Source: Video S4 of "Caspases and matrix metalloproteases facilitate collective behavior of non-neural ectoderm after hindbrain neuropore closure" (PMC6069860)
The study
The authors film the mid-hindbrain neuropore, the opening where cranial neural tube closure usually finishes, in mouse embryos cultured outside the uterus. They track surrounding cells and use chemical inhibitors to test what caspases and matrix metalloproteases (MMPs, enzymes that degrade extracellular matrix) do there.

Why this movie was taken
It is the MMP-inhibitor condition, to be compared with untreated and caspase-inhibited embryos. Embryos at about 8.5 days post-coitum carry H2B-EGFP, which marks nuclei (shown in grey), and are cultured with the pan-MMP inhibitor GM6001 (20 µM). Confocal stacks (4 µm z-steps) were taken every 4 min; the view is dorsal, probably a maximum projection. Two panels run side by side, each with its own clock: left 0 to 536 min, right 0 to 524 min. They are probably two treated embryos, but the paper does not say. Drift correction may shift the image edges. No scale bar is shown.

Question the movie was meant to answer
When MMPs are inhibited, how do the neuropore and the cells around it behave over time?

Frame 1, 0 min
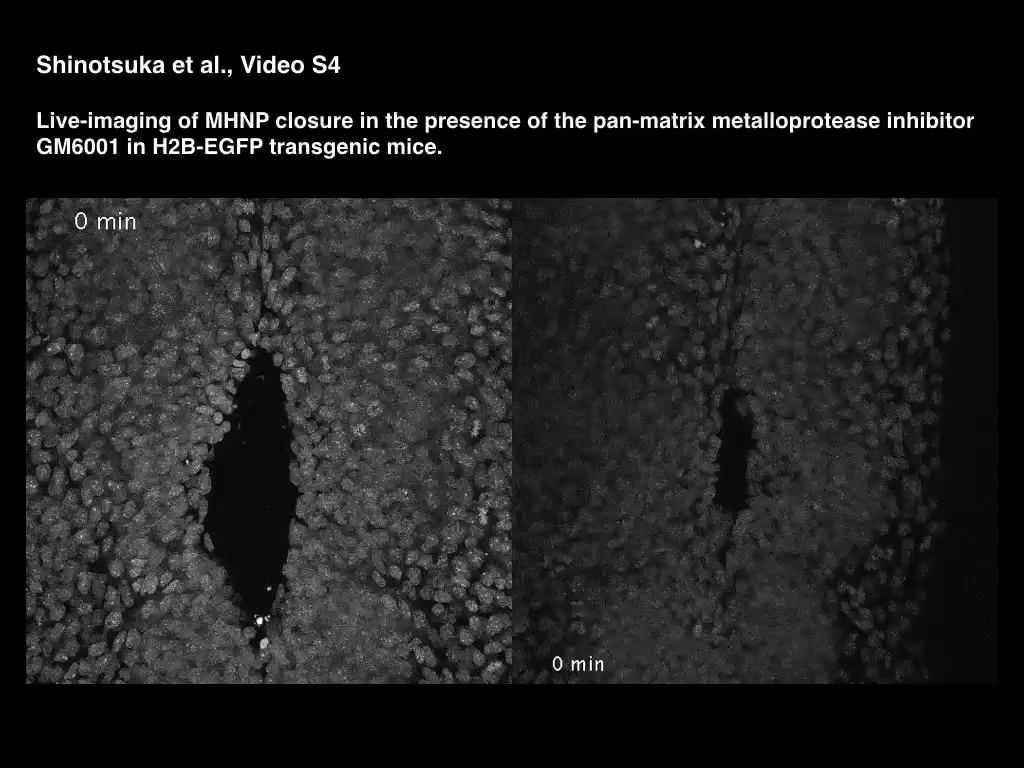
The mid-hindbrain neuropore is the last gap between two neural folds that must meet at the dorsal midline to seal the brain tube. Each fold carries neuroepithelium bordered by surface ectoderm. In normal cranial closure, the folds bend inward while fusion zippers from the ends of the gap, and edge cells make contact across it before the two layers separate into a continuous tube and overlying skin. H2B-EGFP reports chromatin, so nuclear positions, divisions and fragmentation can be followed, but membranes, matrix and tissue identity cannot.

GM6001 blocks the zinc-dependent MMPs, and some related ADAM proteases. The test is whether closure, or the rearrangement of rim cells, needs matrix or surface proteins to be cut.

Both embryos still have open neuropores, at different stages. The left one is a long, spindle-shaped gap lined by densely packed nuclei; the right one is a shorter slit. Beyond the gap ends, nuclei flank a narrow midline seam, most clearly in the left embryo, so the folds have probably already met there. Compact, very bright specks at one end of the left gap are probably condensed chromatin from dying cells. The unequal starting sizes mean closure times cannot be compared directly, and one frame cannot show whether the inhibitor has acted.

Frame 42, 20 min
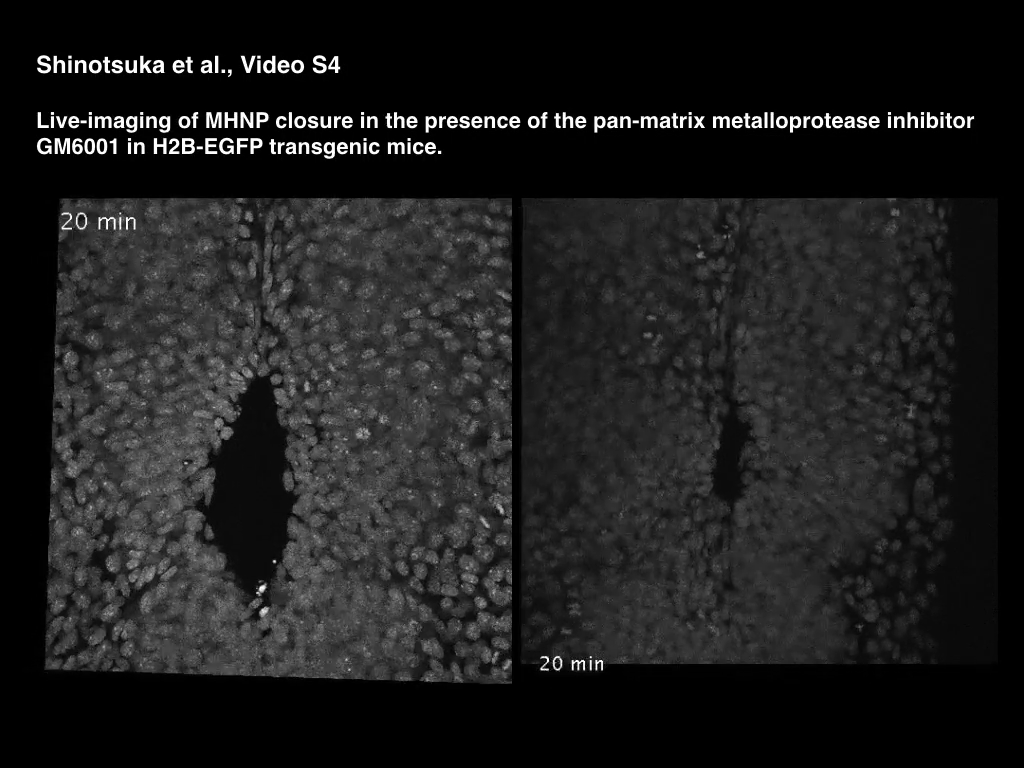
Both neuropores are still closing in the presence of GM6001, mainly by shortening along the midline. Each gap loses roughly a fifth of its length in 20 min, while the left one stays about as wide at its middle. This fits zippering: cells at the gap ends bring opposite rims together and add to the seam. In the left embryo, nuclei now fan around the narrow tip and the seam-side nuclei follow it inward. Tissue shortening or a change in tilt could contribute, because nuclei alone do not show new contacts.

MMP activity is therefore probably not needed for these early steps, provided the drug is already effective; this movie cannot confirm that, or whether the rate is normal.

The bright fragments remain at the left gap's far tip, moving inward with it rather than being cleared. Paired chromatin plates in the right embryo indicate an anaphase, so cells there are still dividing.

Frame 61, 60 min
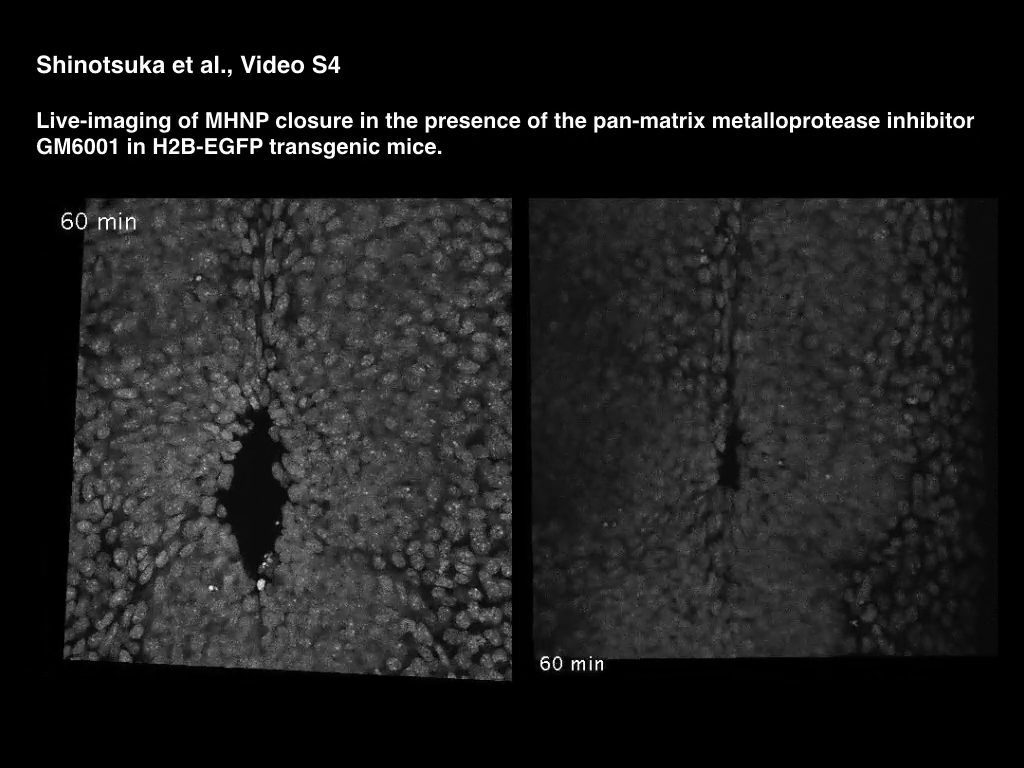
The folds are now approaching each other side to side as well as closing from the ends. Over 40 min the left gap loses roughly a fifth of both its length and its middle width, whereas earlier it mainly shortened. The right slit loses about a third of its length and also narrows. Inward movement of the folds, pulling by rim cells, or both could bring the rims together; nuclei alone cannot separate these.

Rim nuclei in the left embryo keep close neighbours as the margin contracts, and several round ones bulge into the gap near its seam-side tip. These rim cells are probably crowding together and may be reaching across, but their protrusions are unlabelled. A thin midline groove now extends beyond the opposite tip, consistent with newly apposed folds there.

The condensed fragments persist at that tip, and a new bright, compact body appears beside it, probably another dying cell. GM6001 has therefore not visibly stopped closure, although a modest slowing cannot be judged without controls.

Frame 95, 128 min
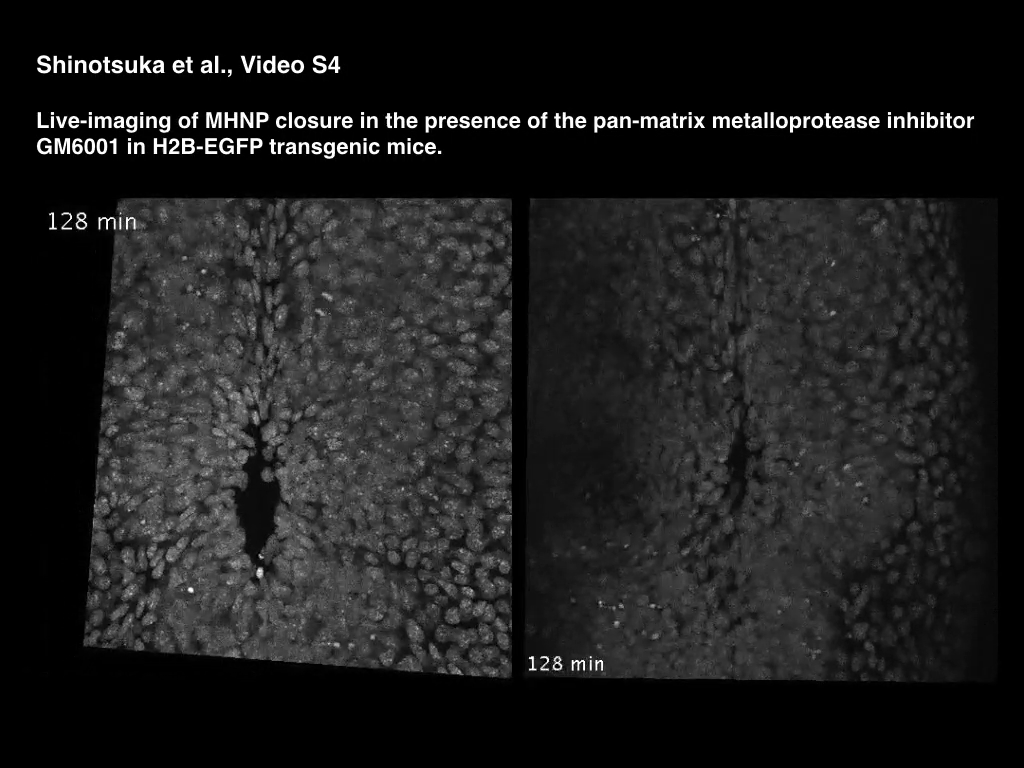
The left neuropore is now closing mainly side to side. Its middle loses roughly a third of its width in 68 min, while its length falls only modestly. Rounded rim cells near the seam-side tip reach into the gap, and one nucleus now sits well inside it, narrowing the distance to the opposite fold. Nuclei around this tip lie elongated and pointing toward the opening, probably because cells are being drawn or crowded toward it; a nuclear marker cannot tell which.

The right embryo makes little net progress: its slit widens early, then narrows again into a ragged gap no shorter than before. Closure there has stalled, or a change in tilt or depth hides it; the inhibitor need not be the cause.

Lateral to the left seam, a chromosome plate separates into two sets, so division completes at least to anaphase. Condensed fragments accumulate away from the rim, notably in the right embryo, probably from apoptosis, while a bright body persists at the left far tip.

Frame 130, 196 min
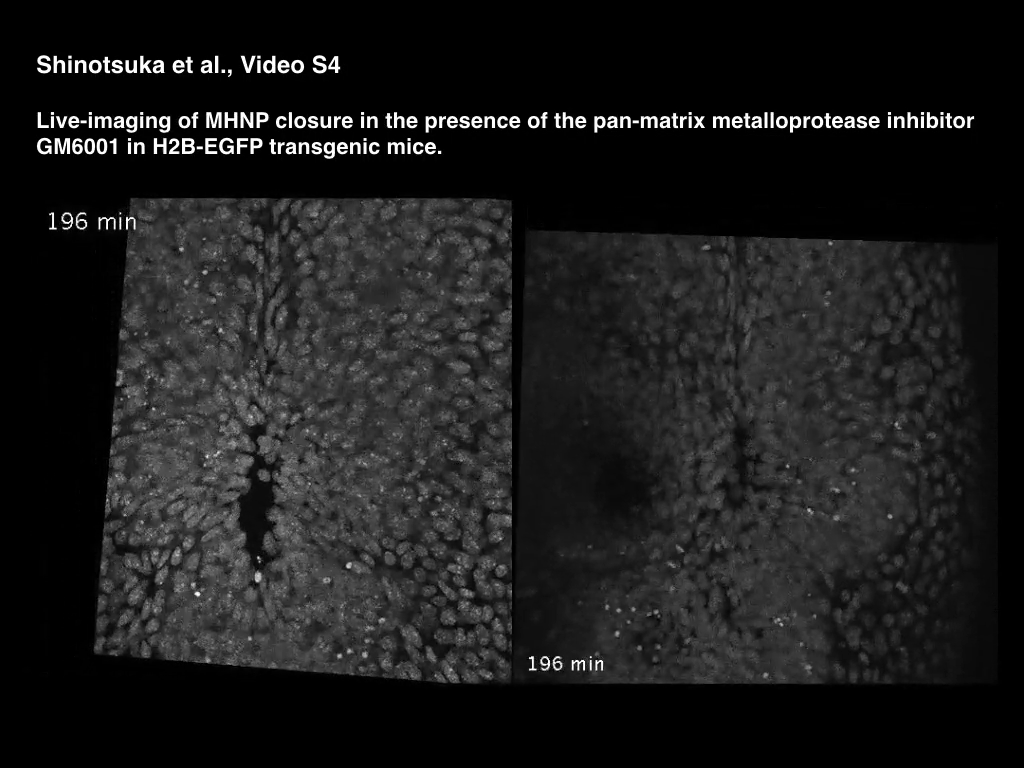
Rim cells now span part of the left neuropore, but its closure slows sharply. Near the seam-side tip, nuclei from both margins meet across the gap and cut off a small pocket from the main opening. The opening loses roughly a third of its area by about 168 min, then hardly any more by 196 min, and its far tip stays put. Closure has therefore shifted from rapid convergence of the folds to cells meeting across the gap, a step that is making little headway. H2B-EGFP cannot show whether these cells adhere, and in a projection they could overlap at different depths.

The right embryo's stall was temporary: its slit first becomes a ragged, star-shaped hollow ringed by rounded nuclei, then shrinks to a faint, narrow depression. The rims have probably almost met, though a deeper gap could be hidden by overlying nuclei. Late closure steps can therefore proceed in GM6001, though their normal speed remains untested.

Lateral to the right seam, a chromosome plate splits into two sets within about 8 min. Condensed fragments remain scattered there, and the bright body still sits at the left far tip, so dying-cell debris has not stopped the rims converging.

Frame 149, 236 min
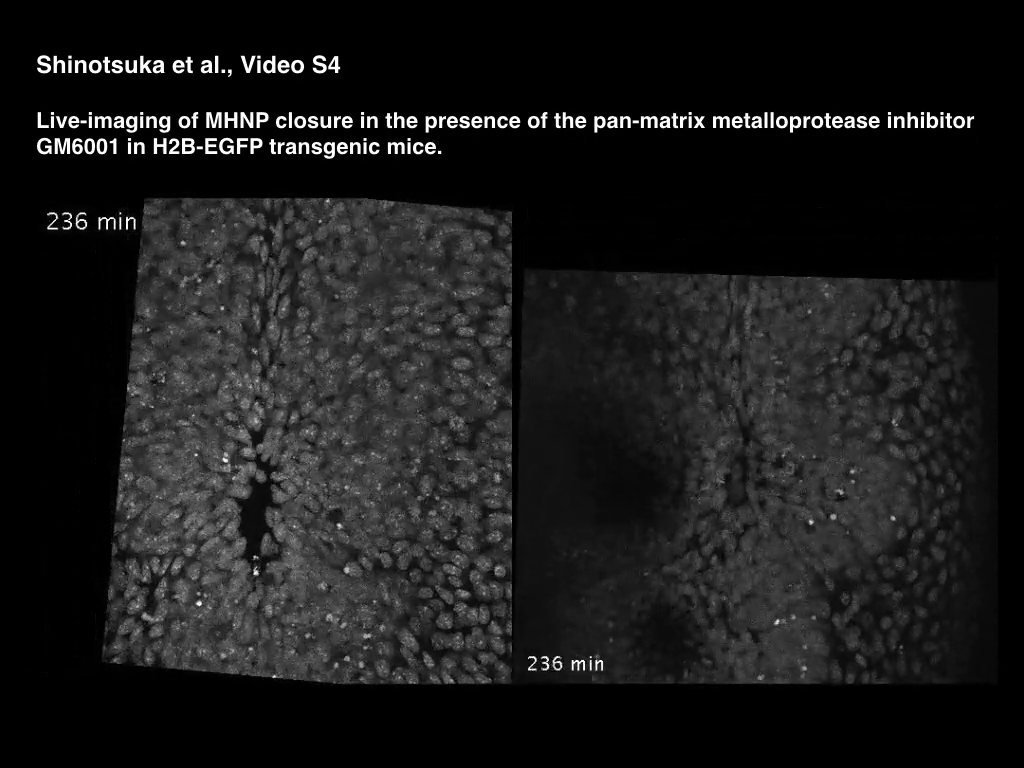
Rim cells in the left embryo continue to close the gap from the seam-side tip. The bridge across the midline now reaches further in, as nuclei from the two margins meet closer to the far tip, and the main opening loses about a quarter of its length and narrows slightly. The far tip still barely moves, so closure is strongly one-sided. Small holes remain between the bridging nuclei, so the cells are probably making patchy contacts before sealing. Elongated nuclei now radiate around the opening, consistent with cells being pulled or crowded toward it. The bright body at the far tip breaks into several pieces by about 212 min, as expected of an apoptotic nucleus coming apart, and the pieces stay in place.

The right embryo does not advance clearly: a faint, lens-shaped depression persists, lined by nuclei on both sides. Its dim floor could be deeper tissue, so my "almost met" reading remains unproven.

Beside this depression, condensed fragments gather around small dark hollows, probably apoptotic cells being extruded or engulfed. Closure and cell death thus both continue in GM6001, though normal rates cannot be judged here.

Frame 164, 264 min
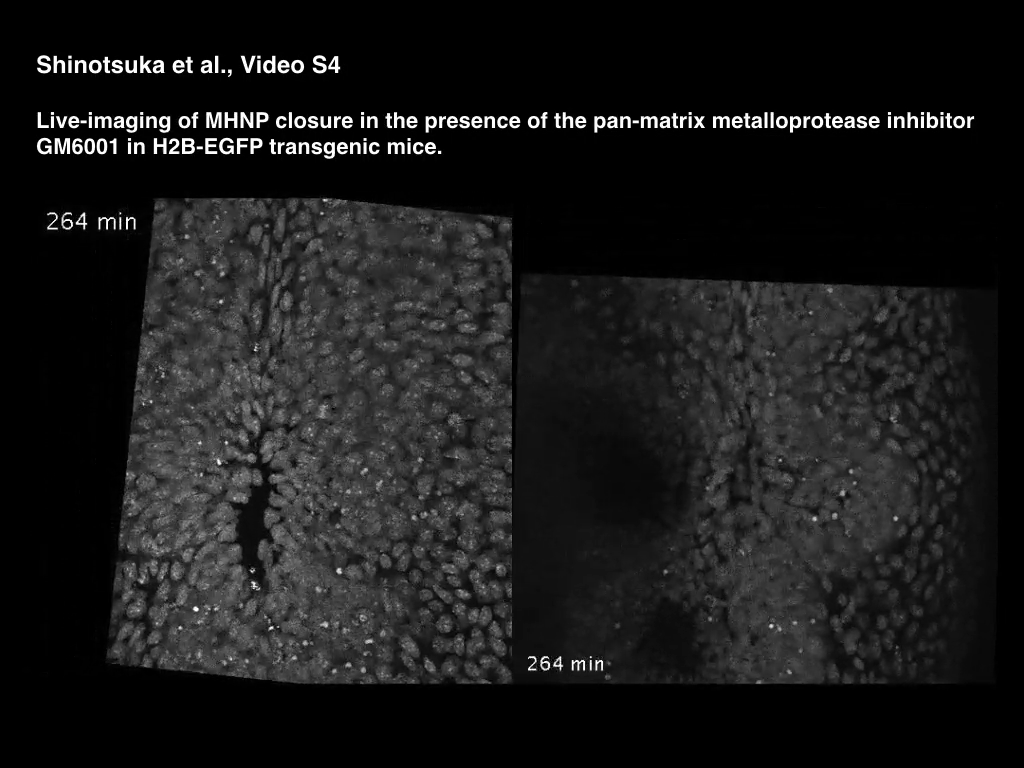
Rim cells in the left embryo hold their ground rather than close further. The main opening stays about as wide and no shorter over 28 min. By about 252 min, the small holes between the bridging nuclei link into a branching cleft that runs back toward the seam, and it remains at 264 min. Some cells there have probably lost or shifted provisional contacts, though cell rounding or a change in tilt could also expose the gaps. This supports the idea that contacts across the bridge were patchy.

Nuclei around this tip form a clearer rosette, with long axes toward the cleft, as expected if the cells are drawn inward or crowded around a shared opening.

A small cluster of bright fragments in the already apposed left seam, visible since about 164 min, is still there, so debris of a cell that probably died after the folds met has lasted well over an hour without being cleared. The right embryo's depression changes little. A pause this brief cannot be attributed to GM6001.

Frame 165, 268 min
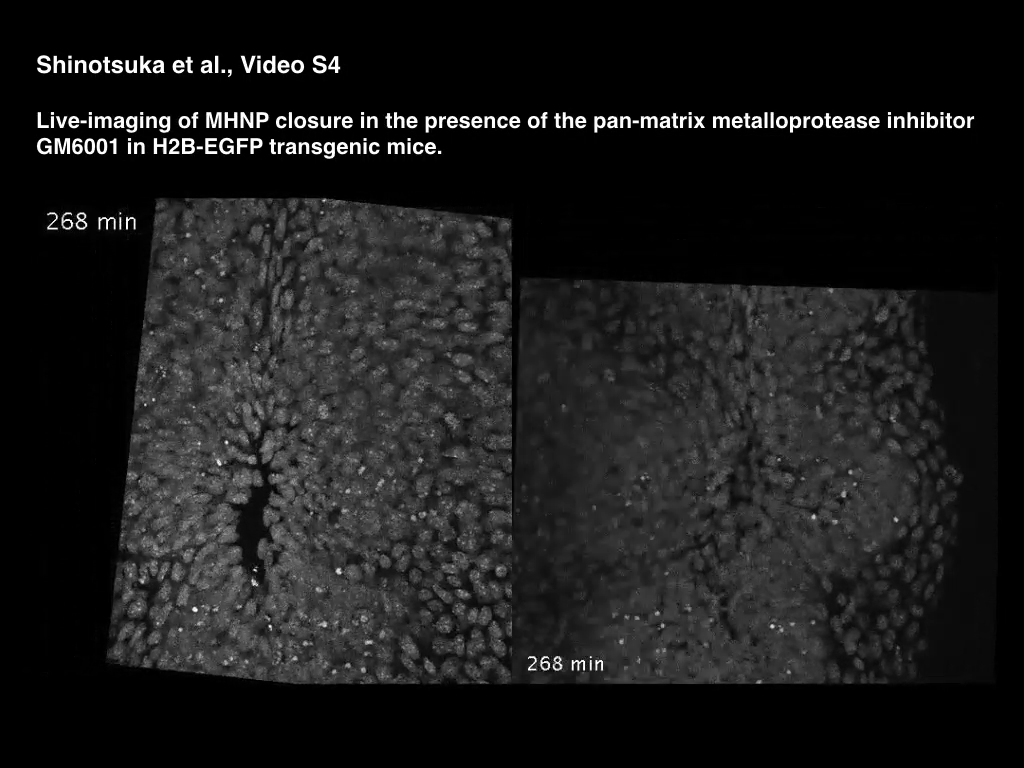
Neither embryo visibly advances closure in these 4 min. In the left one, the main opening, the branching cleft and the rosette of nuclei around it all hold their form, so the pause seen since 236 min continues.

The right embryo's apparent change is almost certainly a shift in imaged depth: a whole fold cannot fill with nuclei in one interval, while the midline depression and neighbouring fragments keep their arrangement. The newly sampled tissue shows a continuous, nucleus-filled fold, so the earlier dark area was not a second opening or lost tissue. Condensed fragments also lie in this fold, including a loose row at about the same level as one across the midline. Cell death is therefore present on both sides, probably as a patterned feature of these folds, though GM6001 or culture stress could contribute. A narrow groove continues along the midline beyond the depression, so the folds may be apposed there but not smoothly sealed.

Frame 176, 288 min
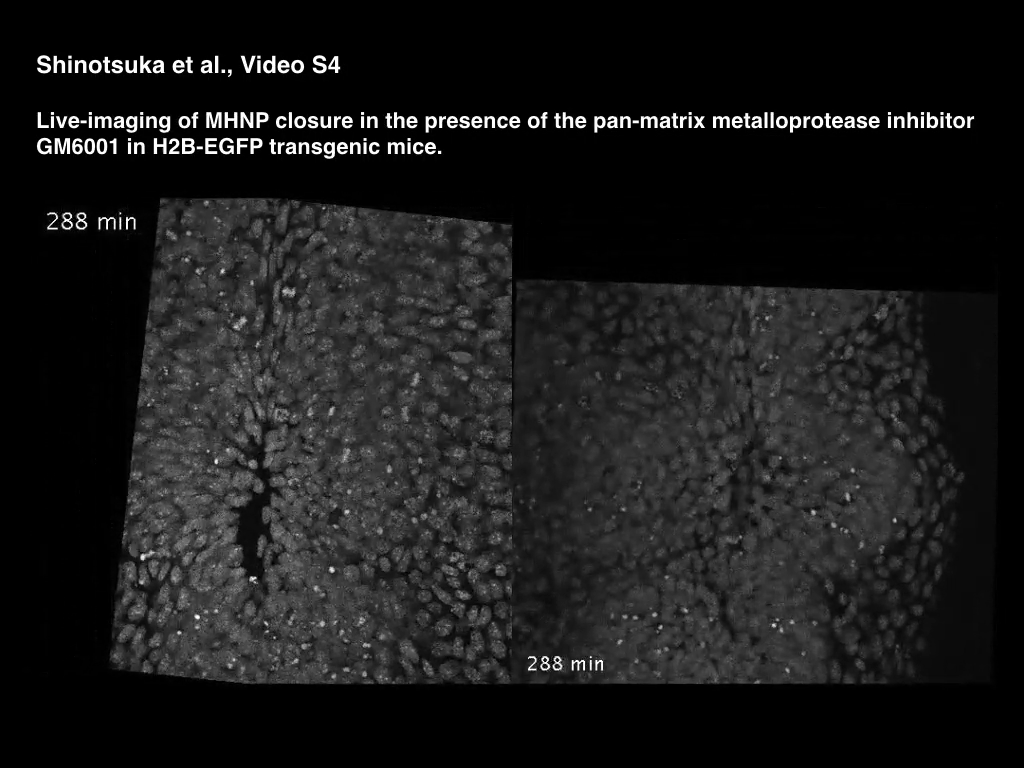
Dividing cells are now the main activity in the left embryo, while closure still barely advances. Two cells, one on each side of the joined seam, round up and condense their chromatin over about 16 min; the one on the side of the broader fold has formed a compact plate by 288 min. More plates appear further out in that fold, and a parallel pair close to the rosette is probably an anaphase. GM6001 therefore does not prevent mitotic entry or chromosome alignment. The grouping could be chance, and any pull on closure from rounding cells is only a guess.

The left main opening shortens slightly at most, and the branching cleft remains between rounded rim nuclei, so contacts there have not visibly re-formed. The bright body stays at the far tip.

In the right embryo, nuclei fill more of the midline depression's dim floor. Its rims may be closing, but continuing depth drift could equally explain this.

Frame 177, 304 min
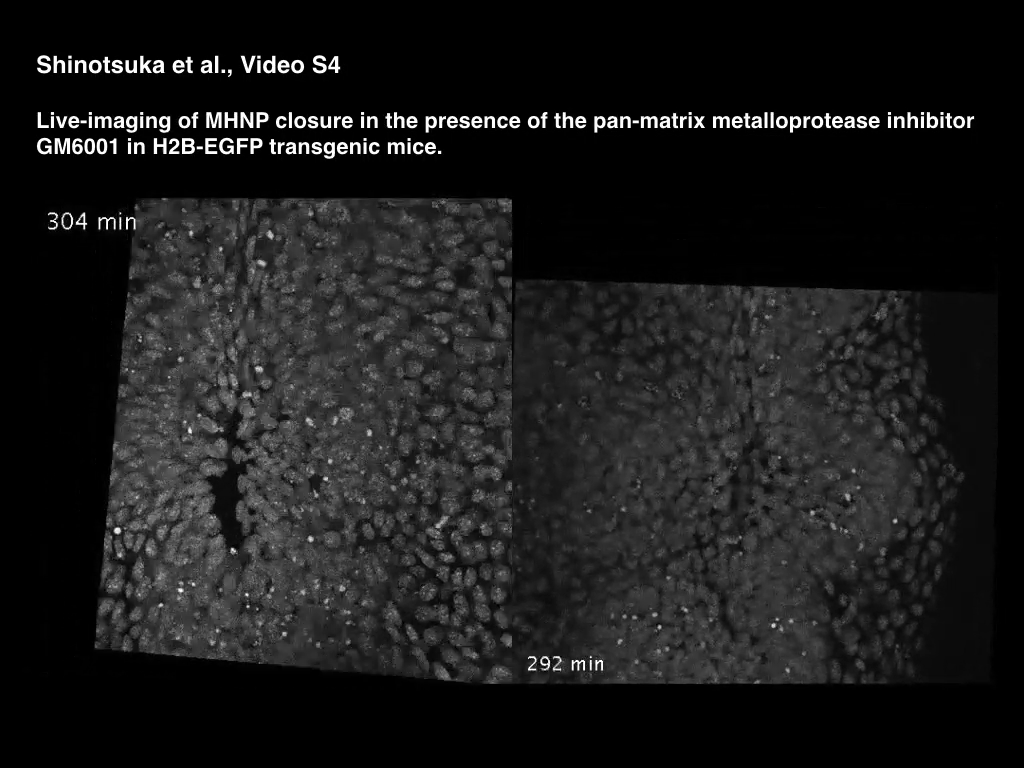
Cells beside the left embryo's seam are completing chromosome separation, while its neuropore barely advances. A rounded cell with condensed chromatin next to the rosette at 288 min gives way to two compact chromatin sets by 304 min. The plate in the broader fold further back along the seam also appears to have split. Both pairs lie roughly along the midline, so these divisions could add cells along the seam, though two are too few to show a rule. A plate deeper in this fold has become a pair too. Mitotic progression therefore continues in GM6001.

The left main opening keeps about the same length and width. The cleft shortens slightly as staggered rim nuclei crowd its neck, perhaps the start of renewed contact, but it remains open. The bright body stays at the far tip, and fragments persist around a small hollow in the broader fold.

The right embryo's clock has advanced only to 292 min, so its lack of visible change says little about closure.

